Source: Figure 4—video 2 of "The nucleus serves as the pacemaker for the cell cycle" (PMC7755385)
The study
The authors film cycling Xenopus laevis egg extract, a cell-free cytoplasm, in wells of a 96-well plate. They add different cell components to test where in the extract mitosis starts.

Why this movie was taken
It tests extract given centrosomes purified from HeLa cells, plus 15 µM aphidicolin, a DNA polymerase inhibitor. No sperm is described as added. About 3 µl of extract forms a layer roughly 200 µm thick under mineral oil; the large disc is one whole well, stitched from 5x epifluorescence images. Red is SiR-tubulin, which is brighter when bound to microtubules (high in interphase, lower in mitosis). Green is NLS-mCherry, which accumulates in nuclei, if present, and disperses when the nuclear envelope breaks down; the paper does not identify the green specks and rings in this movie. The clock is in minutes, from 2.1 to 721.2; distinct frames are about 2 min apart if evenly spaced. No scale bar.

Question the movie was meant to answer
How do the microtubule and nuclear-marker signals change over time and across the well, and where do changes begin?

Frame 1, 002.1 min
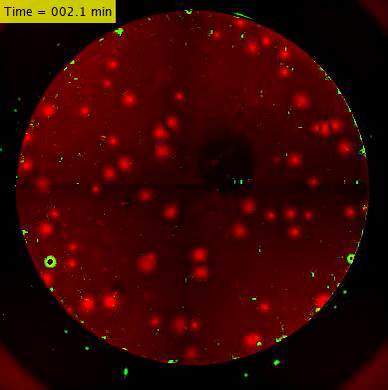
The cytoplasm in this well is a cell-free egg extract that can run the cell-cycle oscillator without a cell. In cycling Xenopus extract, newly made cyclin B activates Cdk1, driving mitosis; Cdk1 then activates APC/C, which destroys cyclin and restores interphase. Active Cdk1 makes microtubules short and dynamic, so SiR-tubulin should dim in mitosis and recover afterward. Local Cdk1 activation can also trigger neighbouring cytoplasm, so mitosis can spread as a wave from a pacemaker. The added HeLa centrosomes test whether centrosomes can set where it starts, with no sperm nuclei knowingly supplied. Aphidicolin should block replication of any DNA present without directly stopping the oscillator.

At 2.1 min, microtubules are probably already gathered into asters: dozens of compact SiR-tubulin foci, scattered across the well, stand above a weaker diffuse signal. Centrosomes probably nucleate them, but 5x imaging resolves neither centrioles nor individual microtubules, and larger foci could be clusters. No convincing nuclei have accumulated NLS-mCherry; similar specks lie outside the well, and the rings remain unidentified. The dim off-centre patch could be cytoplasm that has already entered mitosis, or simply thinner extract. Microtubules are thus already focused locally, but one frame cannot establish the cycle phase or a wave's origin.

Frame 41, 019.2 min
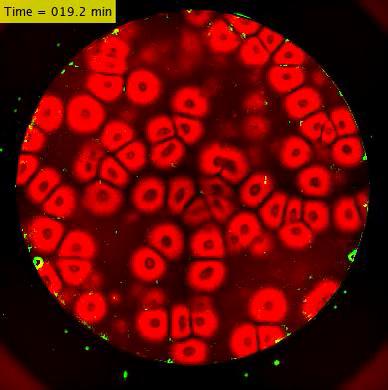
The extract passes through mitosis and returns to interphase, starting from the off-centre patch. That patch was dim already at 2.1 min, so it had probably entered mitosis before the movie began. Between 2.1 and 4.2 min the loss of SiR-tubulin spreads outward from it, reaching most of the well by 6.3 min, last near the lower-left rim. This fits a Cdk1 trigger wave shortening microtubules, though the initiator is unknown.

By 10.4 min the patch holds the largest regrowing aster, so it probably also exits mitosis first. Elsewhere compact foci reappear, many near earlier ones, suggesting that centrosomes persisted and renucleated microtubules as Cdk1 fell. The asters then expand rapidly, and by 19.2 min neighbours meet at straight, dark borders. In other extracts, PRC1 and Kif4A limit microtubule overlap at such boundaries; that is probably happening here. The dim aster centres are unexplained, but contain no clear NLS-mCherry, giving no evidence of nuclei.

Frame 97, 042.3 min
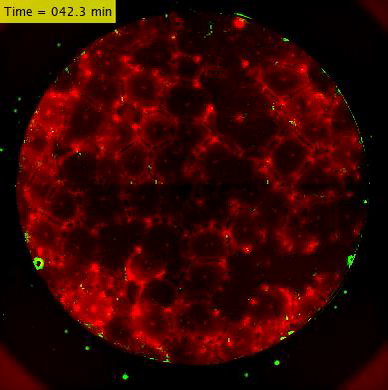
The extract completes an interphase and then enters its next mitosis, about 36 min after the previous one. Until about 36 min, the asters widen into the gaps and tile nearly the whole well with cell-like compartments, separated at first by narrow borders. SiR-tubulin dims inside them from about 27 min and stays strongest near the growing edges, probably because a limited pool of tubulin and dye spreads over more cytoplasm. The dim aster centres I could not explain now hold a bright point, consistent with a persisting centrosome.

Microtubules are lost first at the upper rim, where a small dark zone opens at 38.5 min and widens by 40.4 min. By then single compartments in the middle of the well also empty, without touching that zone. By 42.3 min signal has collapsed across the middle and upper well, far faster than the rim zone could spread, so most of the cytoplasm was probably near its own threshold. The left, lower-left and lower rims keep more. Many compartments have emptied interiors but bright remnants at their borders, so Cdk1 may act earlier near centrosomes, or the borders may hold more stable or clumped material. NLS-mCherry still marks no nuclei, so this mitotic entry needs none that I can detect.

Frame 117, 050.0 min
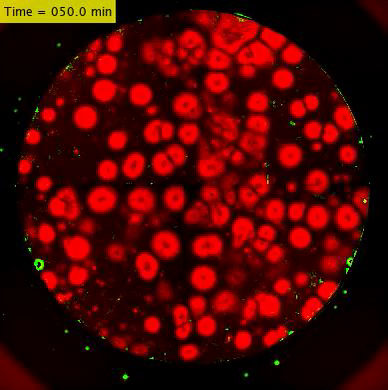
The extract finishes mitosis and re-enters interphase, and mitotic exit starts at the upper rim, where entry also began. By 44.2 min SiR-tubulin is low nearly everywhere, yet one upper-rim aster is already growing while the lower-left rim still holds pre-mitotic microtubules. The bright spot at that upper site at 42.3 min was probably this aster starting to regrow. The lower left loses its microtubules last and has mostly small asters at 50.0 min, as expected if APC/C-driven cyclin destruction follows Cdk1 activation after a similar delay everywhere. The rim led by only a few minutes, however, so most of the well need not have waited for a wave from it.

By 46.2 min compact foci dot the well, and by 50.0 min they are broad discs, probably because falling Cdk1 activity lets microtubules lengthen from persisting centrosomes. The oldest upper-rim asters already meet at dark borders. Some asters lie in close pairs, perhaps from duplicated centrosomes, though chance neighbours would look alike. NLS-mCherry still reveals no nuclei.

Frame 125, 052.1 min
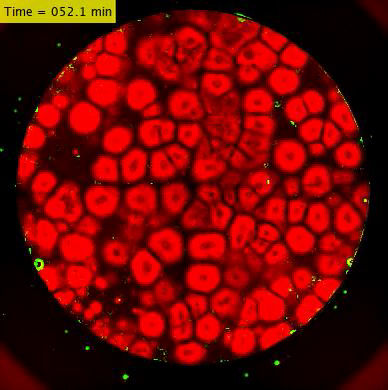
The extract is in early interphase, and its asters are now growing fast enough to meet and divide up the cytoplasm. Taking the well as about 4.4 mm wide (3 µl at 200 µm depth), I estimate that isolated asters gained 40–50 µm in radius in about 2 min, or roughly 20 µm/min. That is close to interphase aster growth reported in other frog egg extracts. Asters flatten where they face a neighbour but stay rounded toward open cytoplasm, and dark gaps persist even between close pairs. Contact therefore probably stops growth locally, as expected if antiparallel microtubule overlaps are being pruned.

The mitotic-exit delay persists: upper-rim asters are already packed and the oldest has dimmed, while lower-left foci have only become small asters. Low nucleation there could also contribute. More asters now show dim centres, perhaps as microtubule mass shifts outward. NLS-mCherry still marks no nuclei, so this partitioning proceeds without any detectable ones.

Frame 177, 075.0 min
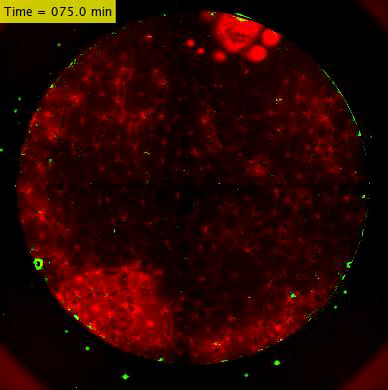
The extract completes another interphase and enters mitosis, again first at the upper rim, where it also started and asters first regrew last cycle. The asters tile the well by about 56 min. Their interiors then dim, and bright central points, some paired, become clear, perhaps as centrosomes duplicate and separate.

At 65.4 min SiR-tubulin drops at the upper rim. The cleared zone widens at roughly 60–90 µm/min (using my assumed well size), close to the roughly 60 µm/min of Cdk1 trigger waves in other frog extracts (PMC11237086). Between 71.2 and 75.0 min most remaining microtubules vanish, several-fold faster than that. Much of the cytoplasm was probably near its own threshold; the lower left is again last. The rim already regrows asters by 69.2 min, presumably as APC/C destroys cyclin.

The rim re-entered after about 26 min, versus about 33 min in mid-well, so it behaves like a faster pacemaker, and its lead has grown from about 2 to 8 min. Centrosome-like foci occur everywhere yet only this site leads, so a centrosome alone seems insufficient. NLS-mCherry still reveals no nuclei.

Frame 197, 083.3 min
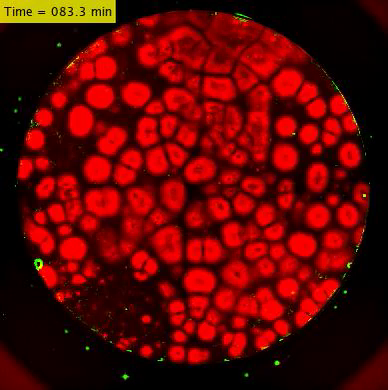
The extract finishes its mitosis and returns to interphase, but the lower left trails a whole step behind. While mid-well microtubules are already gone, the last interphase patch there shrinks from several sides at roughly 70–90 µm/min (with my assumed well size), and SiR-tubulin has largely gone by 81.3 min. Inward shrinkage at trigger-wave-like speed suggests that surrounding mitotic cytoplasm converts it, though slower local timing could contribute.

Outside the upper rim, compact foci regrow across much of the mid-well by 79.2 min, with no clear front. That matches the near-synchronous entry there and suggests Cdk1 falls after a similar local delay, about 5 min, wherever mitosis began. By 83.3 min the asters are broad and bordering, while the lower left remains nearly empty with a few small foci, as expected for late entry.

Many asters start as close pairs and are soon split by a dark seam, consistent with duplicated centrosomes but not proof. NLS-mCherry still marks no nuclei.

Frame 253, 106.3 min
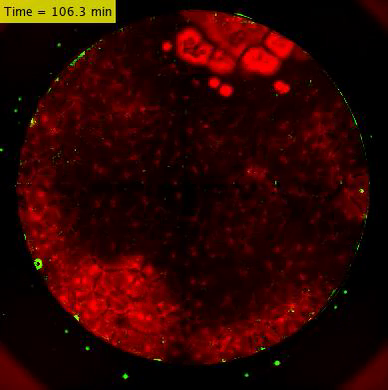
The upper rim leads the extract into mitosis again, and its head start is growing. Asters tile the well by about 88 min, including most of the late lower left. SiR-tubulin then falls at the rim by 92.3 min, about 27 min after its previous loss there, whereas mid-well collapses after about 31 min. The rim's lead therefore stretches from roughly 8 to 12 min, as expected of a faster local pacemaker.

The cleared zone again expands at about 75 µm/min (with my assumed well size), fitting a Cdk1 trigger wave. Between 102.1 and 106.3 min, however, most of mid-well clears far faster than that front could travel, so it probably reached its own threshold. Rim asters regrow by 96.2 min and new ones follow outward, so the rim is in interphase while the lower left has yet to clear.

Many compartments now hold two bright points, strengthening the case for centrosome duplication, which in some other embryos can continue when aphidicolin blocks DNA replication. NLS-mCherry still marks no nuclei.

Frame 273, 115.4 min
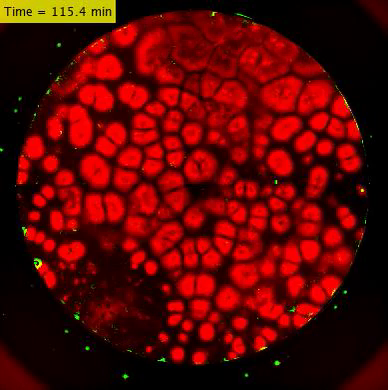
The mid-well leaves mitosis while the lower left is still entering it. Compact foci appear at 110.4 min in the central and mid-left cytoplasm, which had cleared earliest, then at the left, right and lower rims, which held microtubules longest at 106.3 min. Exit thus follows entry after roughly 5 min, as expected if each region's Cdk1 triggers its own APC/C-driven cyclin loss. By 115.4 min the mid-well asters are broad and bordering; those near the late rims remain smaller.

The lower-left interphase patch shrinks inward at about 50–70 µm/min (with my assumed well size) and only a faint remnant survives at 115.4 min. It therefore clears over 20 min after the upper rim, compared with roughly 15 min last cycle. With the rim's period near 27 min, the two ends are approaching a full cycle apart.

Upper-rim asters are tiled and dimming, probably in late interphase. Many asters again regrow as close pairs, split by a dark seam. NLS-mCherry still marks no nuclei.

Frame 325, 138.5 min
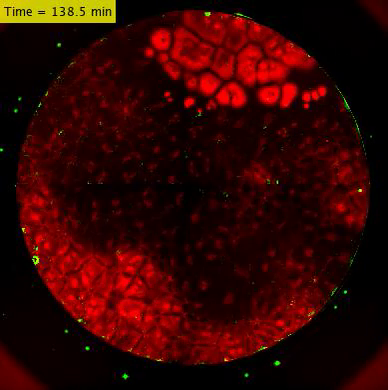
The upper rim starts mitosis again, and a full cycle now separates it from the lower left. At 119.2 min SiR-tubulin is clearing at the rim, about 27 min after its last loss there, while the lower left has barely begun regrowing asters from its previous mitosis.

The mitotic front moves at about 75 µm/min (with my assumed well size). Rim asters reappear by 125.0 min, and their leading edge follows at a similar speed, leaving a mitotic band between two fronts. This fits a travelling Cdk1 pulse ended locally by APC/C. Mid-well still clears mostly on its own, between 133.3 and 138.5 min, but the pulse reaches deeper first as the rim's lead stretches to roughly 15 min. The lower left and other rims remain in interphase.

Many compartments now contain three or more bright points, as continued centrosome duplication without cell division would give, though clustering is possible. Faint foci persist in the cleared cytoplasm, probably mitotic centrosomes. NLS-mCherry still marks no nuclei.

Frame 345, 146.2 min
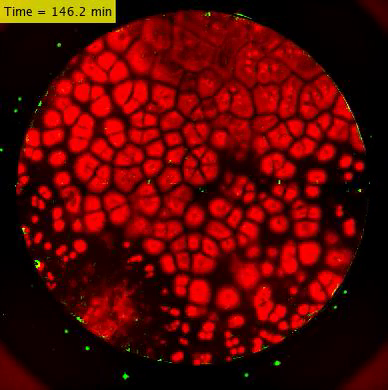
The mid-well leaves mitosis together while the lower left is still entering it. By 140.4 min the left, right and lower rims have nearly cleared. At 142.3 min compact foci regrow first in the central and mid-left cytoplasm, then at those later rims, again about 5 min after local clearing. The upper-rim asters merge with them by 144.2 min, so the travelling front meets cytoplasm already exiting and cannot be followed further.

The lower-left interphase patch shrinks at roughly 50–100 µm/min (with my assumed well size). Its remnant at 146.2 min is about 27 min behind the rim's last loss of microtubules, a full rim cycle.

Faint mitotic bodies often look elongated or doubled, and pairs or clusters of asters regrow among them, some split into quarters by dark seams. They are probably separated spindle-like poles, though 5x cannot show spindles. The upper rim dims in what is probably late interphase. NLS-mCherry still marks no nuclei.

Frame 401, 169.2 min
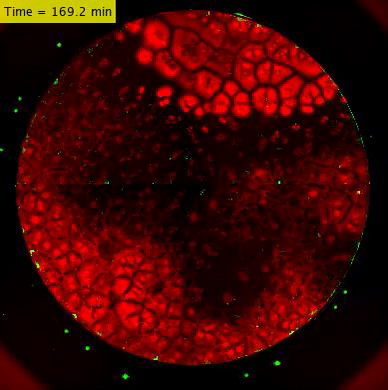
The upper rim begins yet another mitosis before the lower left has finished the previous one. At 150.0 min SiR-tubulin is already lost at the rim, roughly 28–30 min after its previous loss there. The lower left has only just cleared; its asters regrow from the patch edges inward, closing it by 160.4 min. Exit therefore again follows the order of entry.

The rim's mitotic front advances at about 70 µm/min (with my assumed well size), trailed by regrowing asters at similar speed. The mitotic band between them stays near 500 µm wide, so each region spends about 7 min in mitosis. This fits a self-limiting pulse, with Cdk1 igniting the cytoplasm ahead and APC/C resetting it behind.

Between 165.4 and 169.2 min most of mid-well clears far faster than the front could travel, again probably on its own clock. The lower left, lower and side rims lag. Before clearing, many compartments hold several bright points, consistent with accumulating centrosomes. NLS-mCherry still marks no nuclei.

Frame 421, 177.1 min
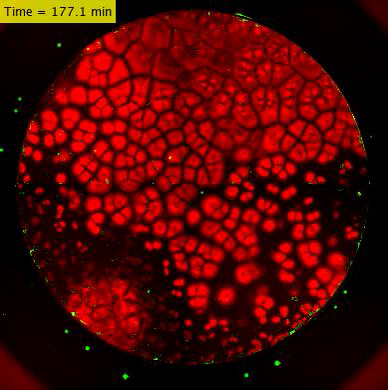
The mid-well leaves mitosis while the lower left is still entering it, so opposite phases again share one cytoplasm. At 171.2 min asters regrow mainly along the edge of the upper-rim territory. By 173.1 min compact foci extend to the well centre, and by 175.0 min discs cover much of the mid-well. At several hundred µm/min (with my assumed well size), this outruns the rim's pulse, so it is probably a phase wave: neighbouring regions cleared slightly earlier or later, and each destroys its own cyclin after a similar delay. By 177.1 min the upper asters are tiled, while the right rim, which cleared late, has only sparse small ones.

The lower-left patch shrinks at about 70 µm/min and a remnant persists, roughly 27 min behind the rim's last clearing.

Asters now often regrow as groups of four or more divided by seams, consistent with repeated centrosome duplication. The rim is dim but still tiled, probably in late interphase. NLS-mCherry still marks no nuclei.

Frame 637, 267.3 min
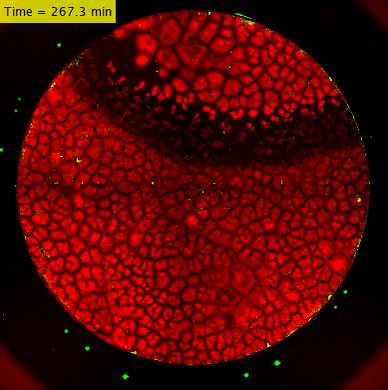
The upper rim's mitotic pulse takes over more of the cytoplasm across three rim cycles. At 206.3 min most of the well ahead of it has lost its microtubules, probably on its own clock. At 238.5 min, with the pulse about equally far along, only a pocket in the lower middle clears separately. By 267.3 min a continuous mitotic band about 600 µm wide (with my assumed well size), trailed by regrowing asters, crosses toward interphase cytoplasm. Its front moves at about 75 µm/min, fitting a Cdk1 trigger wave.

The rim's cycle lengthens from about 27 to roughly 32–35 min, perhaps as energy or cyclin synthesis declines, but slower regions still have time to be captured. The lower left is entered by a similar band at 252.1 min while the rim is already mitotic again, so successive pulses coexist.

Interphase asters now tile much of the well in smaller, more numerous compartments, probably because centrosomes keep multiplying and separating. NLS-mCherry still marks no nuclei.

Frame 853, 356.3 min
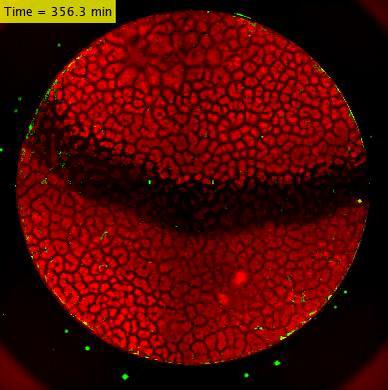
The upper rim now drives the extract almost alone, sending two more mitotic pulses across it. The first crosses mid-well at 313.5 min and enters the lower left by 327.1 min, just as a small new patch at the rim loses its microtubules. By 356.3 min this second pulse spans the well, with tiled interphase asters on both sides. Cytoplasm ahead of it has not cleared on its own, as most of the well had at 206.3 min. Capture is incomplete, though: the lower right clears broadly at 281.3 min and again outpaces the front before 327.1 min, probably near its own threshold.

Successive pulses reach the same depth about 38–40 min apart, so the pacemaker is still slowing, while the front holds near 75–80 µm/min (with my assumed well size). Cyclin build-up may be weakening while Cdk1's switch-like feedback stays strong.

Compartments are smaller still, fitting continued centrosome multiplication. A few outsized bright asters in the lower middle remain unexplained. NLS-mCherry still marks no nuclei.

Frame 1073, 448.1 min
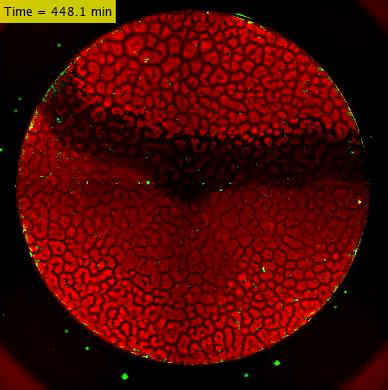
The upper rim now paces nearly the whole extract, but more slowly. One mitotic pulse crosses from mid-well into the lower left by 388.5 min. The rim starts another by 371.2 min, which reaches mid-well at 402.1 min and the lower-left rim by 433.3 min, when a third is already spreading from the top. Only the lower right still clears over a broad area, perhaps partly on its own clock.

Comparing pulses at matched depths, the interval lengthens from about 44 to 53 min. Yet the front still moves at roughly 70–75 µm/min through the upper and middle well (with my assumed well size), and the mitotic band is about 500–600 µm wide, giving 7–8 min in mitosis. The slowdown is therefore nearly all interphase, probably because cyclin accumulates more slowly as the extract ages, while Cdk1 switching and APC/C reset remain intact. The lower left is an exception: fronts there have dropped from nearly 70 to about 50 µm/min over several cycles, so this late-cycling cytoplasm is probably less excitable.

Compartments shrink only a little further, so centrosome multiplication or separation may be stalling. The outsized asters fade after 371.2 min. NLS-mCherry still marks no nuclei.

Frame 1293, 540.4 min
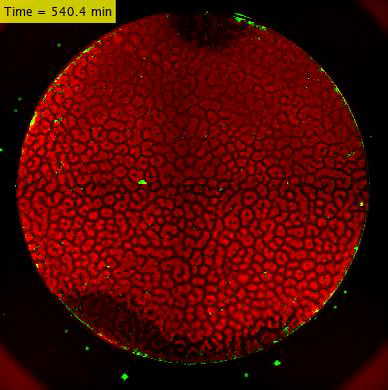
A single pacemaker at the upper rim now drives the whole extract, sending one mitotic pulse at a time. One pulse passes mid-well and reaches the lower rim by 479.2 min, just as the upper rim loses its microtubules again. That new pulse follows the same path and reaches the lower-left rim at 540.4 min, when the top is starting another. Crossing takes about as long as one cycle, so successive pulses barely overlap. The lower right, which still cleared broadly on its own before, is now swept by the continuous front.

Pulses recur about 55–61 min apart, yet the front moves at roughly 65–80 µm/min over most of the well (with my assumed well size), falling to about 45–50 µm/min in the lower left. Mitosis lasts about 8 min, within a band near 500–600 µm. Interphase therefore lengthens far more than mitosis, probably through slower cyclin build-up, while Cdk1 ignition and APC/C reset persist. A central bulge leads both fronts, perhaps locally more excitable cytoplasm.

Compartment size is broadly stable. The bright mid-left NLS-mCherry speck survives the mitotic pulse, unlike a nuclear signal; no nuclei are evident.

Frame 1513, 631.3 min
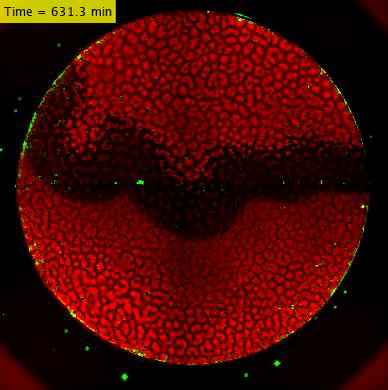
The upper-rim pacemaker sends two more mitotic pulses through the extract, and in the second a new interior source joins it. The rim loses its SiR-tubulin at 540.4 and again by about 602 min, and the pulses match at most depths about 62–64 min apart, so the slowdown is easing but not over. Each pulse ends at the lower left roughly when the next begins.

The new source is a small dark spot that opens in interphase cytoplasm left of centre at about 619 min, well ahead of the front. It expands as a circle at about 60 µm/min (with my assumed well size) and joins the main band by about 625 min, and its asters regrow early at 631.3 min. That is how an independent mitotic pacemaker should behave. Faint NLS-mCherry specks lie at this spot, but specks are there in earlier frames too and equally bright ones elsewhere start nothing, so a nucleus is unproven.

The main front moves at about 60–70 µm/min, slows to 40–45 µm/min in the lower left, and exceeds 100 µm/min in the central bulge. There microtubules are lost along a column ahead of the front around 560 min and again near 621 min, with matching early aster regrowth. This cytoplasm is probably near its own threshold.

Ahead of the front, microtubules fade and aster borders blur over hundreds of micrometres before clearing sharply. These are the oldest interphase asters, and slowly rising Cdk1 may prime them, though ageing alone could dim them.

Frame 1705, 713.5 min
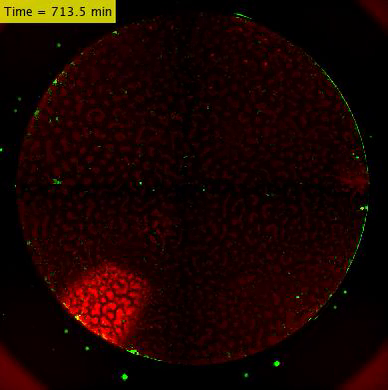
The extract completes one more pulse, then its regular cycle breaks down into widespread microtubule loss. The old pulse ends at the lower-left rim around 671.2 min, just as the upper rim enters mitosis again. That new front advances at roughly 65–75 µm/min over most of its path (with my assumed well size), and asters regrow behind it from about 677 to 690 min.

From about 681 min the lower-right and left rims become new starting sites. The lower right had cleared only about 25–30 min earlier and the left about 43 min earlier, both too soon for the 60-min cycle. Both dark zones expand at about 65 µm/min, like mitotic fronts, but no asters regrow inside them. By 698.1 min nearly all the new upper asters have faded too, far too early for another normal mitosis. By 713.5 min only a shrinking lower-left patch keeps strong SiR-tubulin, over faint aster-like remnants elsewhere.

The late lower-left edges retreat at about 30–50 µm/min, close to the 40–45 µm/min of the last ordinary mitotic fronts there. The fronts therefore look mitotic, but the return to interphase fails. Mitotic arrest is plausible; caspase-driven death, which travels near 30 µm/min in other frog extracts, or energy failure could also contribute, and no reporter here distinguishes them. NLS-mCherry still marks no nuclei.

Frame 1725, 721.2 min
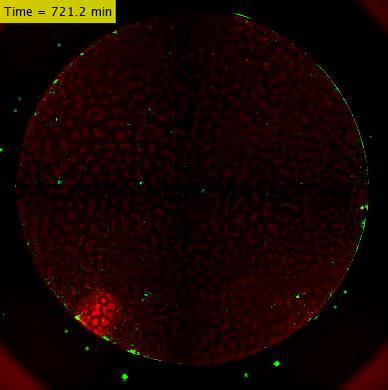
The extract loses its last interphase microtubules without resuming the cycle. The lower-left patch shrinks from its inner and side edges toward the rim, yet its asters keep their compartments and dark borders until the edge reaches them. Its top and inner edges retreat at about 30–50 µm/min (with my assumed well size). Earlier mitotic fronts in this same region moved at about 40–45 µm/min, and published apoptotic waves near 30 µm/min, so speed cannot identify the process.

The absence of recovery is more telling. Recent mitotic cytoplasm regrew asters within about 9 min, but much of the well has been dim for over 20 min, and no compact foci expand behind this edge. SiR-tubulin stays at or slightly below its usual mitotic minimum, so the microtubule loss resembles mitosis without exit. Faint aster-like remnants stay in place, and the weak signal at the right rim fades. The cycle has stopped in a low-microtubule state, which could be mitotic arrest, caspase activation or energy failure; the frames do not favour one strongly. NLS-mCherry still marks no nuclei.

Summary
This egg extract runs the cell cycle without cells or detectable nuclei. Cyclin synthesis probably raises Cdk1 activity, which shortens microtubules; APC/C then destroys cyclin, and asters regrow, probably from centrosomes, meeting at dark borders that divide the cytoplasm into compartments.

The first recorded mitosis spread from an off-centre patch by 2–6 min. From 38.5 min the upper rim entered first in every cycle, with an early period near 27 min, against about 31 min in mid-well and 35 min in the lower left. Mid-well at first cleared almost together, probably on its own clock. By 119 min the rim was a full cycle ahead of the lower left, and by 356 min its pulses captured most of the well. Fronts moved at roughly 65–80 µm/min (assuming a 4.4 mm well), fitting Cdk1 trigger waves, but slowed in the lower left from about 70 to 40–45 µm/min. The period lengthened to about 63 min by 631 min. From about 681 min microtubules were lost from several rims, and by 721 min almost everywhere, without recovering.

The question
The movie answers the microtubule part clearly. SiR-tubulin falls and recovers repeatedly, first from the off-centre patch (2.1–10.4 min), then from the upper rim (38.5, 65.4 min onward). Near-synchronous clearing (102–106 min) gives way to a travelling mitotic band (267.3, 356.3 min). A separate interior source opens at about 619 min, and new rim sites join the final collapse (681–698 min). NLS-mCherry marks no convincing nuclei; its specks never become numerous, as they do in the companion extract given sperm.

Why mitosis starts at the rim is answered only partly. Centrosome-like foci are widespread, yet one site leads. The companion extract without sperm, nuclei or centrosomes also sends repeated mitotic bands from one rim, so centrosomes are not needed for a rim source. Another companion with centrosomes, whose title mentions no aphidicolin, later shows several interior sources, some at or beside NLS-mCherry puncta, as expected if nuclei make pacemakers (PMC7314552). These are single wells, so centrosomes could still contribute, and the rim's advantage is unexplained.

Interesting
1. The rim period more than doubles, from about 27 to 63 min, while mitosis lengthens only from about 7 to 9 min. Interphase cyclin build-up may weaken while Cdk1 switching stays strong (moderately confident). Slower fronts in the lower left suggest that excitability falls locally. A Cdk1 FRET sensor, cyclin measurements and added cyclin mRNA could test this.

2. Regrowing foci rise from about 50–60 after the first mitosis to roughly 240 by 171 min, and compartments shrink until about 450 min, then only slowly. The companion without added centrosomes keeps large compartments over most of its well. Centrosomes probably duplicate without nuclei despite aphidicolin until something becomes limiting (fairly confident of multiplication, unsure of the limit). Acentrosomal asters could contribute. Labelled centrin and a Plk4 inhibitor would distinguish these.

3. The final loss starts at rims far too early in the cycle, spreads at speeds like mitotic fronts, and leaves SiR-tubulin near its mitotic minimum with static remnants. The centrosome-free companion ends in a similar lasting dim state. Failed mitotic exit, caspase-driven death and ATP failure all remain possible (low confidence in any). A caspase reporter, caspase inhibitor, Cdk1 sensor and added energy mix would separate them.

